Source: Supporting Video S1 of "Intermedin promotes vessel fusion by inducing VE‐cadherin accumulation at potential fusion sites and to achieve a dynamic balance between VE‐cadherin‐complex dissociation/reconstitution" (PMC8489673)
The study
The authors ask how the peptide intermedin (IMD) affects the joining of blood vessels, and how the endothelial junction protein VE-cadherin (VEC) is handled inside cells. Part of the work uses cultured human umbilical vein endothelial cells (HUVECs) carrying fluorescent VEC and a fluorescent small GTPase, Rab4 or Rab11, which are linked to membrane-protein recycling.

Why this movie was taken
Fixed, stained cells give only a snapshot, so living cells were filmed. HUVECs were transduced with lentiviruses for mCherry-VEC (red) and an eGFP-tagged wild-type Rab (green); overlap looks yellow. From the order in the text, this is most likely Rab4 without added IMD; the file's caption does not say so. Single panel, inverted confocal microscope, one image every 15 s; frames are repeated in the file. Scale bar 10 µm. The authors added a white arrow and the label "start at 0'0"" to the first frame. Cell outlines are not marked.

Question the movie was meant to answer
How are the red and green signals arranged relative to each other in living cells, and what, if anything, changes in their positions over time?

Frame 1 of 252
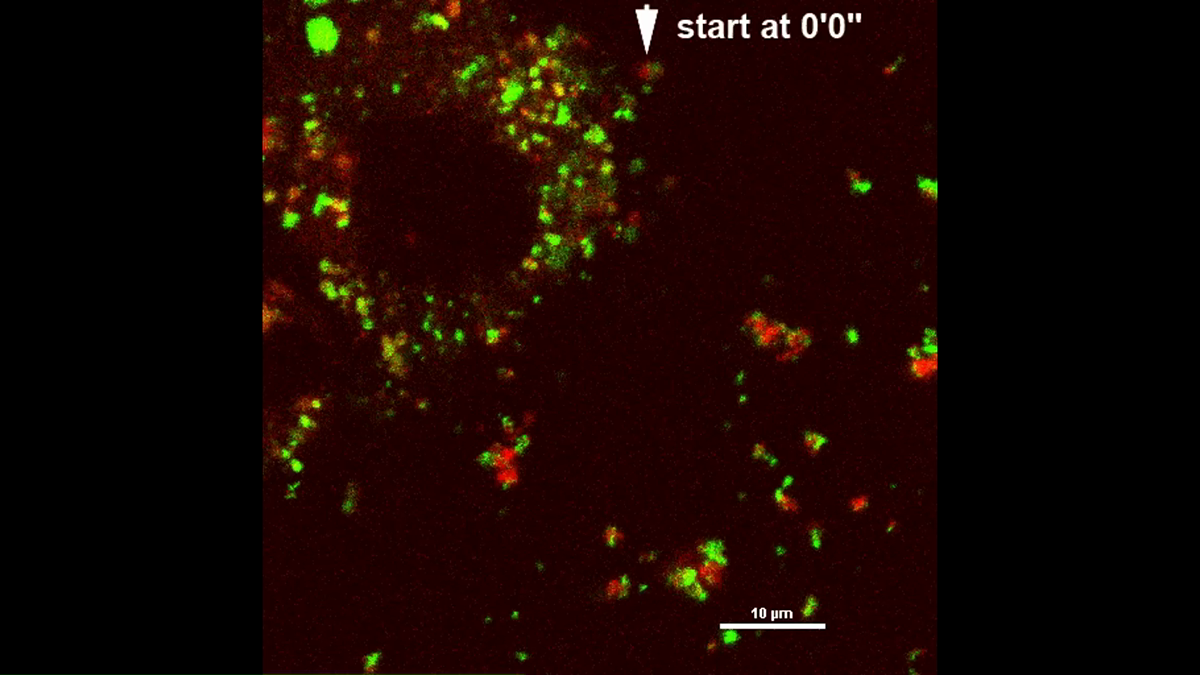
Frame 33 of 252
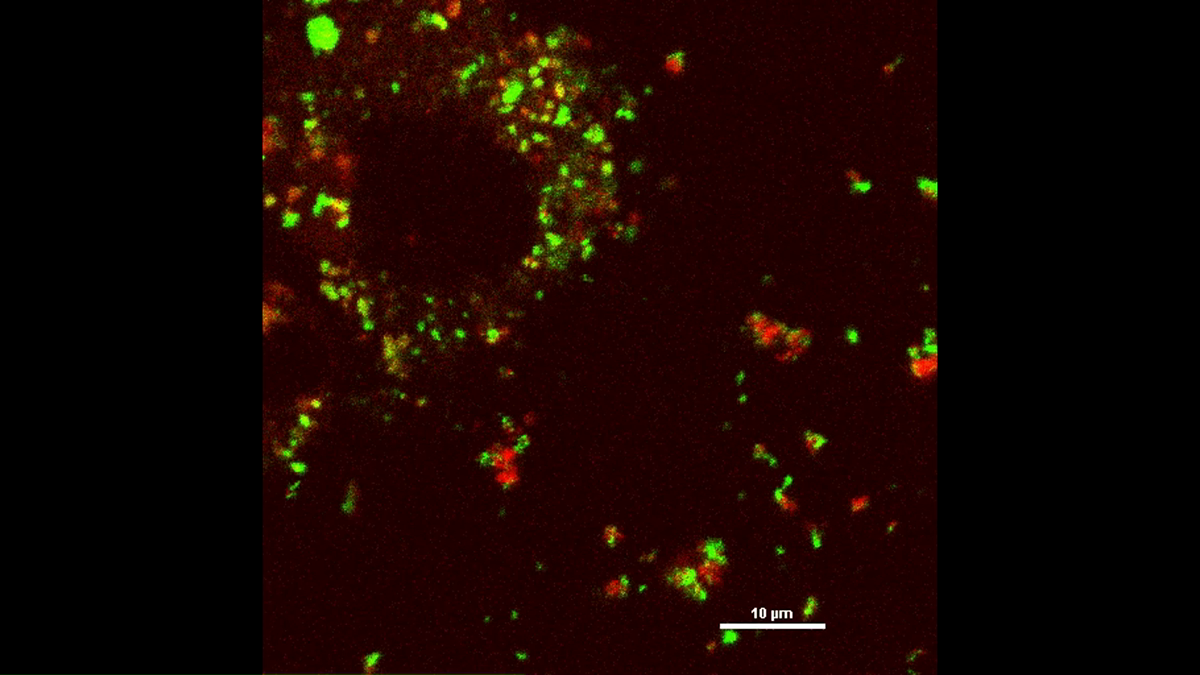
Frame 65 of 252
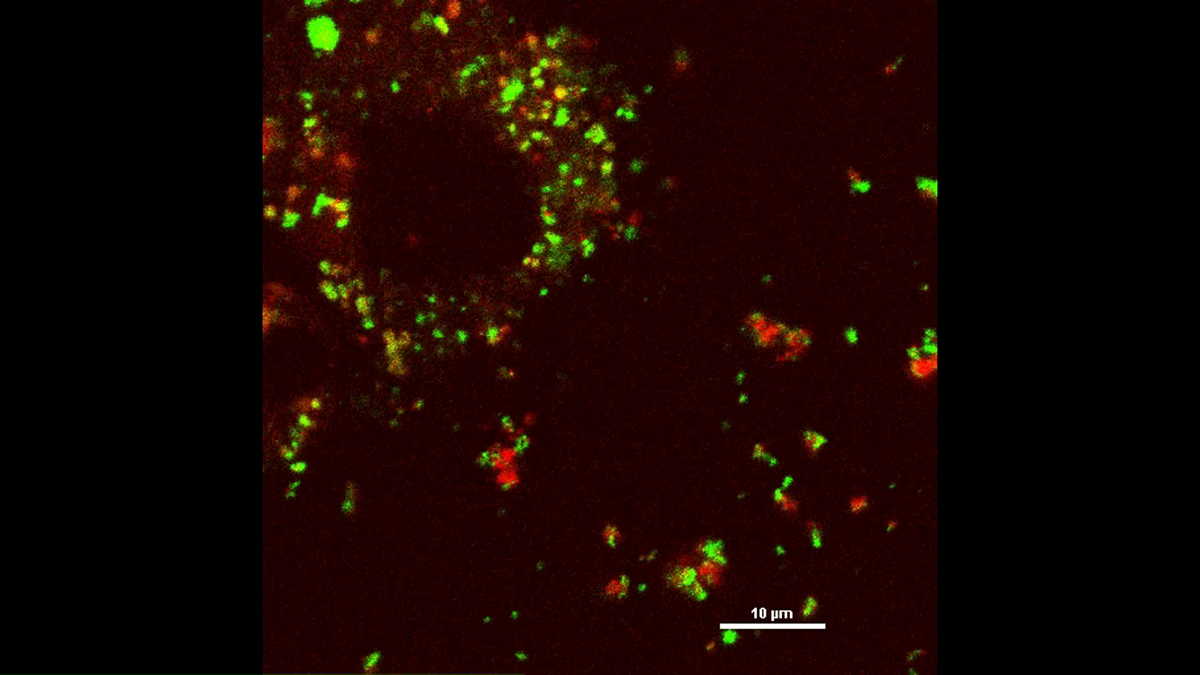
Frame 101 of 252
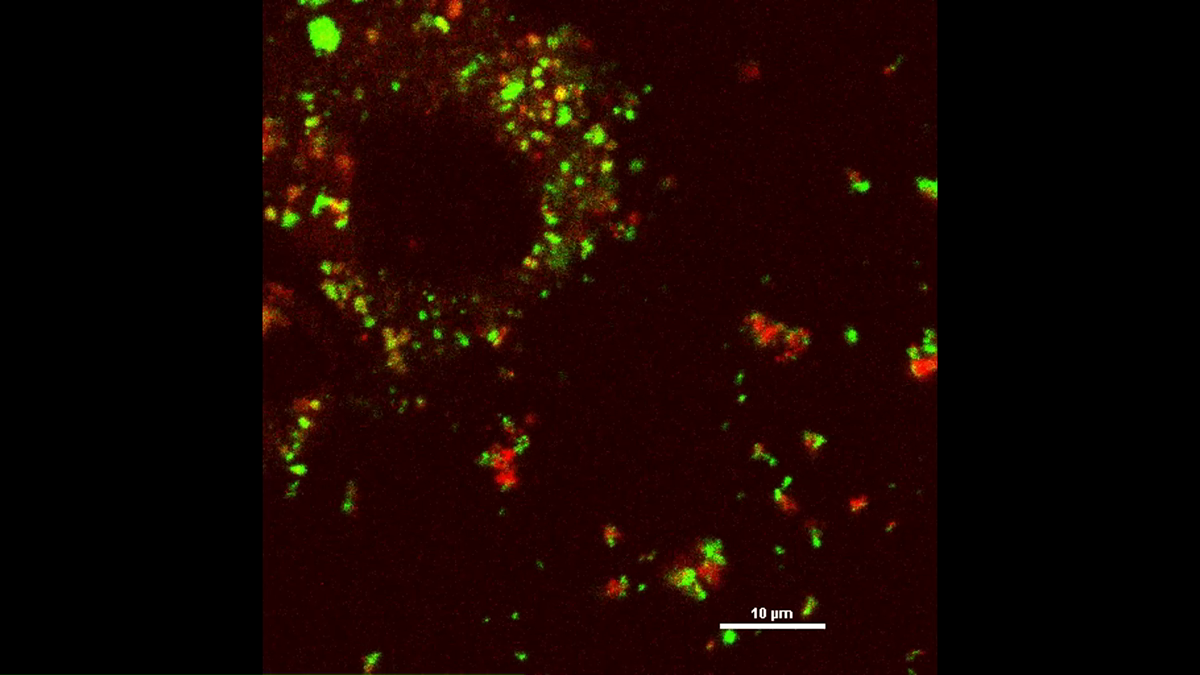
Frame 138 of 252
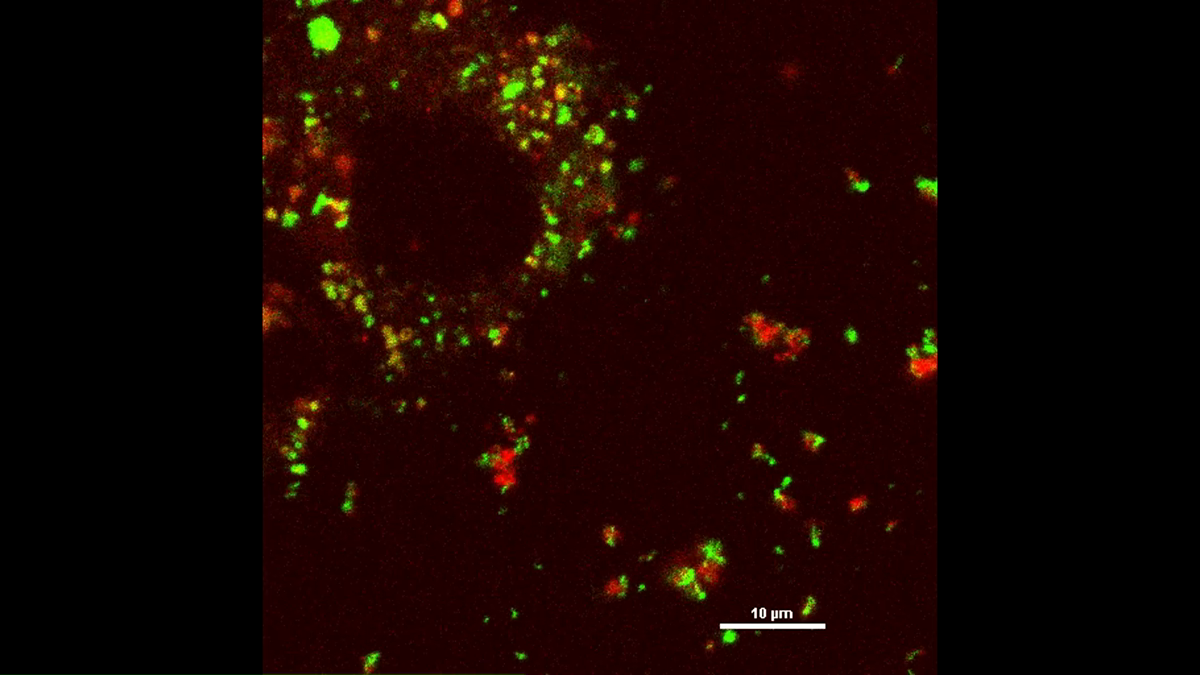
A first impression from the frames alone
One VEC–Rab body travels about 27 µm while comparable bodies stay nearly fixed. Seen: one body about 1 µm across moves away from the nucleus across an almost empty zone. It stalls and reverses but keeps a net bias, and no other conspicuous body, whether Rab-rich, VEC-rich or mixed, makes a comparable trip. Established: endosomes can move intermittently on microtubules. Inference: one long-range mover among dozens is odd if outward VEC–Rab traffic is routine. It may be a rare motor-engaged carrier. It could also be a loose body carried by flow or rolling on a surface, because its steps lack clear heading memory and it repeatedly leaves focus. These options lead to opposite readings of the movie as evidence for recycling.

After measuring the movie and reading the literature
One lone travelling speck, already reported, identity uncertain
In this one film, a single red-and-green speck wanders 27 µm outward in 8 minutes while its neighbours stay almost still, as the authors already reported, but the film cannot show whether it is a carrier inside the cell or a loose fragment.

First, what could not be tested: these movies carry no membrane, cytoplasm or microtubule label and no surface quench, so whether the body lies inside a cell, and what moves it, is unknown.

The observation itself is correct for one body in one field. The file contains 33 distinct images 15 s apart. One red-green body leaves the edge of the perinuclear crowd and reaches the field edge 27.3 µm away in 8 min. After correcting tracker jumps its path is about 46 µm, 9 of 30 steps go backward, and successive headings are almost unrelated. The field shifts only about 0.1 µm, and 114 other seeded bodies have a median net movement of 0.47 µm. A permissive linker finds this as the only trip above 6 µm; a strict one breaks it where the body is faint.

The axis between its red and green lobes changes by a median 46 degrees per 15 s, while most static two-colour bodies keep theirs, and the offset does not follow velocity. Noise in dim frames may contribute. The body also dims and returns, most simply by leaving focus. Such motion suits something loosely held, but cargo inside cells rotates too. Its residual motion, about 0.03 µm²/s, speaks against a freely suspended particle and matches intracellular lysosomes. At 15 s, ordinary second-long motor runs would also look memoryless.

Sister movies do not settle it. Four of five opened contain at least one track above 6 µm, none matching this run; S7 has none. In S4 one arrowed body, nearly 6 µm long at a size-inflating threshold, travels 19 µm with its axis unaligned to its path; that one is hard to accept as a recycling vesicle. S4 tracks lean one way, but their step-by-step movements are barely shared, and other movies show no common direction. Fragment and carrier therefore stand about equal, near 45% each.

The paper already says that one or several endosomes per field travel far while others vibrate, cites this 8 min journey, and plots about two movers per field; Fig. 7A arrows this body. A few far movers among many is normal for endosomes. Its Rab perturbation data favour the intracellular reading. One detail needs correcting: plotted speeds near 2 µm/s do not fit this journey at 0.057 µm/s, but would fit µm/min. The finding is real and already reported; what remains is a modest caution about the assay.

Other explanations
1. Motor-driven intracellular carrier, the authors' view (about 45%). For: outward net bias; intermittent movement with reversals is normal; Rab4/Rab11 knockdown and dominant negatives are reported to reduce movement; S7 is slow, one movie only; D is in an intracellular range. Against: no track label, no heading memory (15 s hides second-scale runs), large brightness changes.
2. Loose or surface-tethered fragment, including a body on a moving membrane process (about 45%). For and against as above; no process or tether is visible and none is labelled.
3. Freely suspended particle in bulk flow (about 5%). For: steady net drift. Against: wobble far too small; no shared direction shown outside S4.
4. Identity error in tracking (below 5%). Faint images u16, u26, u27, u29 leave gaps and strict linking breaks the track; but the montage is continuous and the permissive linker recovers the trip.
5. Stage drift, repeated frames or channel delay: rejected as causes of the trip.

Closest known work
Nearest: PMC8489673 (source, opened): same movie and same claim of few long-range movers; nothing of the observation is left as new. Left over are only the axis-turning measurement in one body and the unit inconsistency.
PMC3167862 (opened in passages): Rab5 endosomes mostly move short distances and occasionally make longer, faster excursions; 28 frames/s, 1-2 µm/s for the longest passages. Same rarity principle; different Rab, far faster sampling.
PMC3908945 (opened in passages): lysosome diffusion 0.071 (normal) and 0.030 µm²/s (swollen); different organelle and 0.3 s sampling.
PMC5638882 (opened in passages): nanorod cargo rotates and moves in depth inside living cells, so turning does not prove an extracellular body.
PMC7463713 (opened in passages): HUVECs release VE-cadherin-containing vesicles; does not track micrometre bodies over endothelium.
PMC6510885 (opened in passages): Rab4-linked VE-cadherin recycling by colocalisation and recycling assays; no single-body tracks in the passages read.
PMC8110786, PMC10323252: seen in searches only, not opened.

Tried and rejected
Stage drift, duplicated frames and channel delay as causes. Steps of up to 6 µm near u26-u28 in a check were tracker jumps to a static neighbour, corrected in a check. A 4.25-image (about 64 s) oscillation in y over the first 18 images (permutation p 0.02) was absent in x and brightness and not significant after multiple tests. Bounded wobble: mixed p values, not claimed. Common flow: step correlations 0.06 (S3), 0.13 (S4), 0.20 (S5, n=22), weak. Mover frequency by condition: not claimed, because automated linking is unreliable in crowded S3-S5. Not run: brightness-matched control for axis turning, and half-maximum size of the S4 body.

